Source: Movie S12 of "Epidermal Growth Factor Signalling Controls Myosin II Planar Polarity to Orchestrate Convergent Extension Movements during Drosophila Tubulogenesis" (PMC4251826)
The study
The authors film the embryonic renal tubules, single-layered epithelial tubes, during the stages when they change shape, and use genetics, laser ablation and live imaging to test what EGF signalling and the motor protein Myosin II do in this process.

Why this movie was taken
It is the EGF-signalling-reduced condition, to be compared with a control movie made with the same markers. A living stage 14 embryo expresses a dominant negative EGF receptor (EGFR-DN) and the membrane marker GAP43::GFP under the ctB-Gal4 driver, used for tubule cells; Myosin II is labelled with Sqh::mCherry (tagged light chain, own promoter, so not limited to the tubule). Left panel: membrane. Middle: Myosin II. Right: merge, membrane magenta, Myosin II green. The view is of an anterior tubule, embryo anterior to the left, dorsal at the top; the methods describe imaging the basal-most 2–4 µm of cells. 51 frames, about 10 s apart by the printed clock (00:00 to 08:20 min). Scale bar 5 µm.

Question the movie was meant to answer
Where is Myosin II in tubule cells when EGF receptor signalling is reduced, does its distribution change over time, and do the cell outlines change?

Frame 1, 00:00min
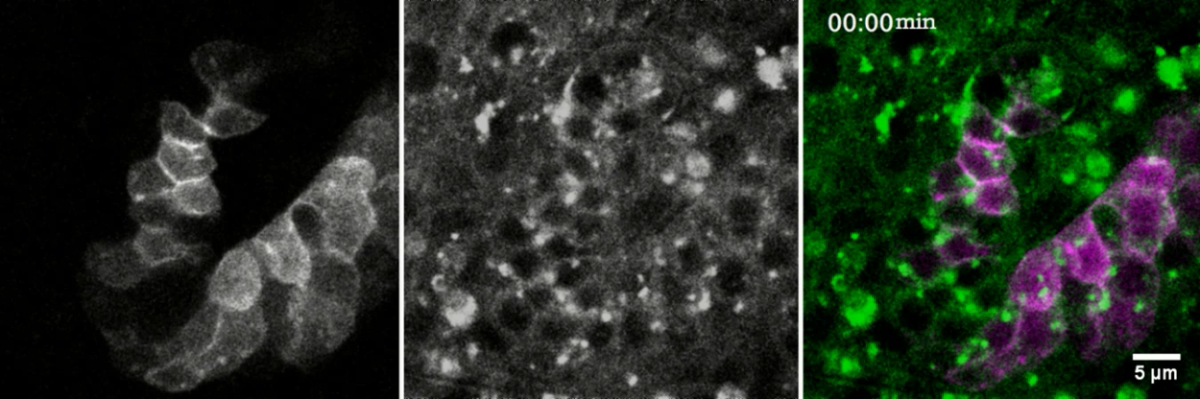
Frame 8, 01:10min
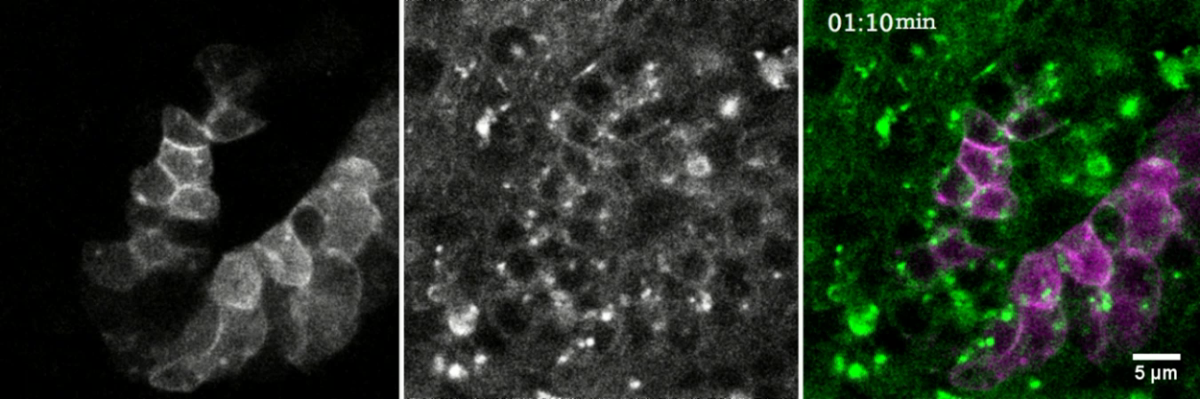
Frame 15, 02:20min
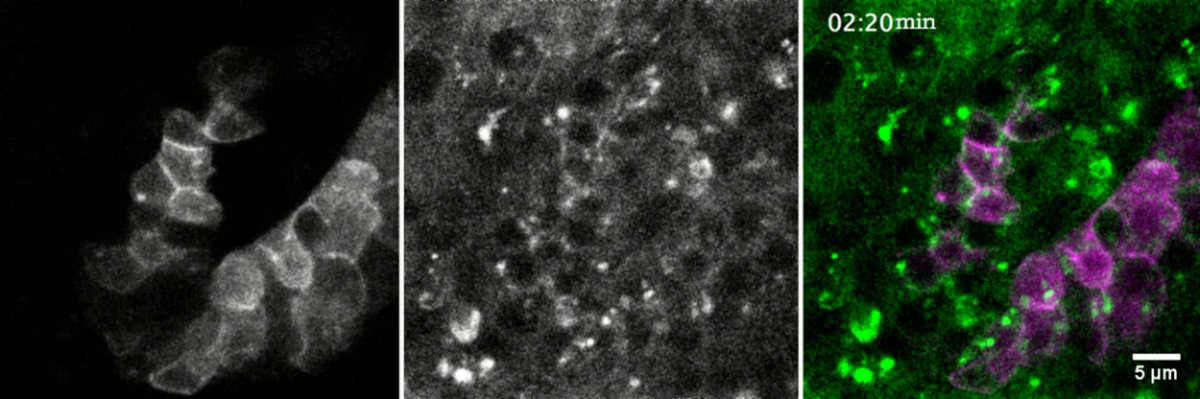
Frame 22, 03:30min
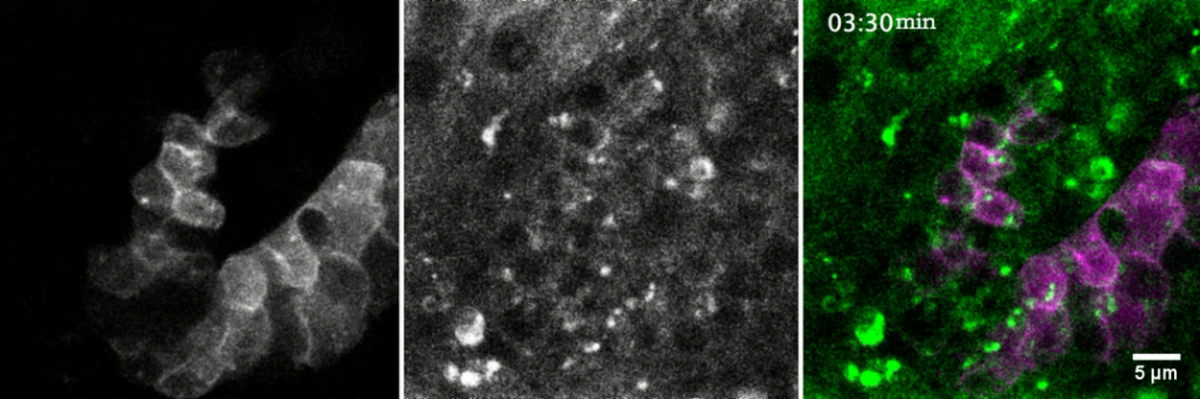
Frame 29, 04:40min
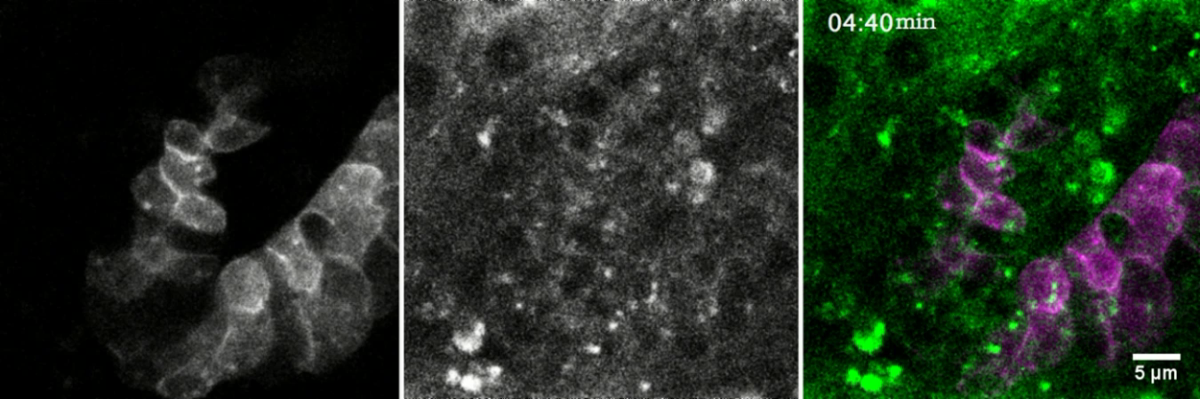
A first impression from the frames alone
A Myosin patch becomes a crescent-like arc, shrinks to one spot and fades over about five minutes. Frames: a broad Myosin patch at the start becomes a curved string of spots roughly 4 µm long (my estimate from the scale bar) by about 01:10-02:50. It reduces to mainly one far-corner spot by about 03:30-04:10 and is weak by 05:20. This is the nearest thing to a crescent in the movie, and it resembles one slow accumulation and dispersal, slower than the roughly 1.5 min events noted in the control. The cell does not clearly shrink. Inference: reduced EGF reception may slow Myosin cycles or uncouple them from shape change rather than abolish them; or this faint cell expresses little EGFR-DN and keeps some pulsing. Focal drift, bleaching, or Myosin in an unlabelled neighbour could also explain it. It qualifies the reading that no tubule cell shows crescent-like behaviour.

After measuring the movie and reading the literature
A Myosin patch condenses and fades, once
In one fly kidney-tubule movie with weakened EGF signalling, a single patch of the motor protein Myosin at the edge of one faintly labelled cell narrows to an arc, then a spot, and fades over about five minutes, but its start was not filmed and it happened only once, so it cannot be read as a slowed Myosin cycle.

What cannot be tested comes first. Deciding whether this is a slowed pulse needs depth information, a filmed onset and a second EGFR-DN Myosin movie. The set has none of these. The count is one event, in one lobe, in one movie.

Kidney-tubule cells of the fly embryo normally gather Myosin II into brief crescents at one side of their base, and the paper says these pulses fail completely when EGF reception is blocked. The first reader noticed a possible exception, and the sequence is there. After removing about 2.8 µm of tissue movement, a patch of about 12 µm² narrows to a string of spots by frames 8-17, to mainly one spot by frames 22-31, and is faint from frame 33. It reaches half intensity at 4.5 min. It follows the rim of a faint GAP43-labelled lobe, with the Myosin peak inside the labelled edge in 8 of 8 frames sampled. That favours the labelled cell but cannot exclude a neighbour lying against it.

What is missing is a pulse. The patch is complete when filming starts and no second one is seen. Part of the spot's brightening is display scaling: the movie maximum climbs from 194 to 255 in seven frames, and 8 of 10 comparison objects brighten too.

The fade itself is more than a general loss. Tracking each comparison object on itself, 2 of 10 fall comparably by frame 33, one being a patch beside the chain that also condenses to spots; 8 of 10 persist at 0.61-1.06, including all 4 in labelled tissue. This counts against bleaching alone and leaves the residual-pulse and neighbour readings open. Steady GAP43 in the lobe argues against gross focal loss, though a small shift would go unseen.

In the control, one crescent measured in a similar way nearly doubles within a few frames and is gone in about two minutes. The EGFR-DN patch outlasts the 63 control pulses reported, 0.9-4.1 min, but a truncated decay gives no cycle length. Lack of shape change is uninformative: the lobe shrinks modestly at one threshold, and the paper finds no single-cell link in controls.

Figure 5F contains the patch without comment; Figures S2, S3, S4 and supplement S5 do not address it.

My reading is a pre-existing clump dispersing and perhaps slipping out of plane, about 50%. A neighbour's Myosin is about 23% and a slowed residual pulse about 17%. The event at most adds a footnote to "only static puncta are seen"; it does not overturn the result.

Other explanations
(1) Residual, slowed Myosin pulse in an EGFR-DN tubule cell: about 17%. FOR: the arc follows the labelled rim in 8 of 8 sampled frames, lasts at least 4.5 min to half intensity against 0.9-4.1 min for 63 control pulses, and falls more than 9 of 10 comparison objects. AGAINST: 1 decay with no onset; the lobe's proximal-distal orientation and EGFR-DN level are unknown; durations are defined differently.
(2) Normal Myosin activity in a cell with little EGFR-DN: about 5%. FOR: weak GAP43 (lobe about 22, chain cell about 90-100). AGAINST: weak GAP43 may only mean a shallow optical cut; the measured control crescent is shorter.
(3) Myosin in an unlabelled neighbour lying on the lobe: about 23%. FOR: Sqh::mCherry is not limited to the tubule, no z information, and both strongly fading comparison objects are outside or beside the label while 4 of 4 labelled-tissue objects persist. AGAINST: the spot stays registered to the rim through 2.8 µm of movement, which does not exclude an attached neighbour.
(4) Bleaching, display scaling or focus alone: about 5%. AGAINST: very unequal fading between objects and steady lobe GAP43.
"Uncoupled from shape" is not discriminating: lobe plus adjacent cell area 55.9 to 52.8 µm²; the lobe window falls from 10.0 to about 8.1-8.6 µm² by frames 16-22, a modest decrease that partly counts against "does not clearly shrink" but is threshold- and fade-dependent. The paper finds no single-cell correlation of pulse and shape even in controls (Figure S2).

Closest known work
PMC4251826 (source; opened in passages) is the nearest: same movie, control pulses 0.9-4.1 min (mean 1.98, 63 pulses in 37 cells), EGFR-DN said to abolish them. What is left as new: one undiscussed, slowly dispersing rim patch in the EGFR-DN movie, cause unknown.
PMC4759631 (opened in passages): in fly follicle cells, loss of flapwing makes the period of basal Myosin oscillation highly variable. Same idea of altered basal Myosin timing; different tissue and regulator, true repeated oscillations.
PMC5865161 and PMC5399299 (search abstracts only, not opened): ROCK/phosphatase and adhesion control of basal Myosin oscillation in follicle cells.
The tracheal placode EGFR/Myosin result (ref 66 of the source) was not found by search; known only through the source's sentence.

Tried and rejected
Adjacent-frame drift tracking underestimated movement (7 px); replaced by template tracking, which agreed across three regions at 25-28 px. Repeated frames rejected: every consecutive pair differs. Fixed boxes for distant blobs overstated fading in one case; redone with self-tracking. An automatic search for elongated Myosin components on labelled margins flagged only this patch (3 of 26 sampled frames: 1, 3, 11) and the left patch (4 of 26: 1-7). It missed the visible arc at frames 13-17, so its failure to find others is weak evidence. Bleaching alone rejected. An arc wholly outside the label rejected by edge profiles. Positive control: one S11 crescent rises from 66-90 to 133-161 at frames 8-15 and is gone as a crescent by about frames 16-19, about 1.6-2.4 min at 12 s per frame.

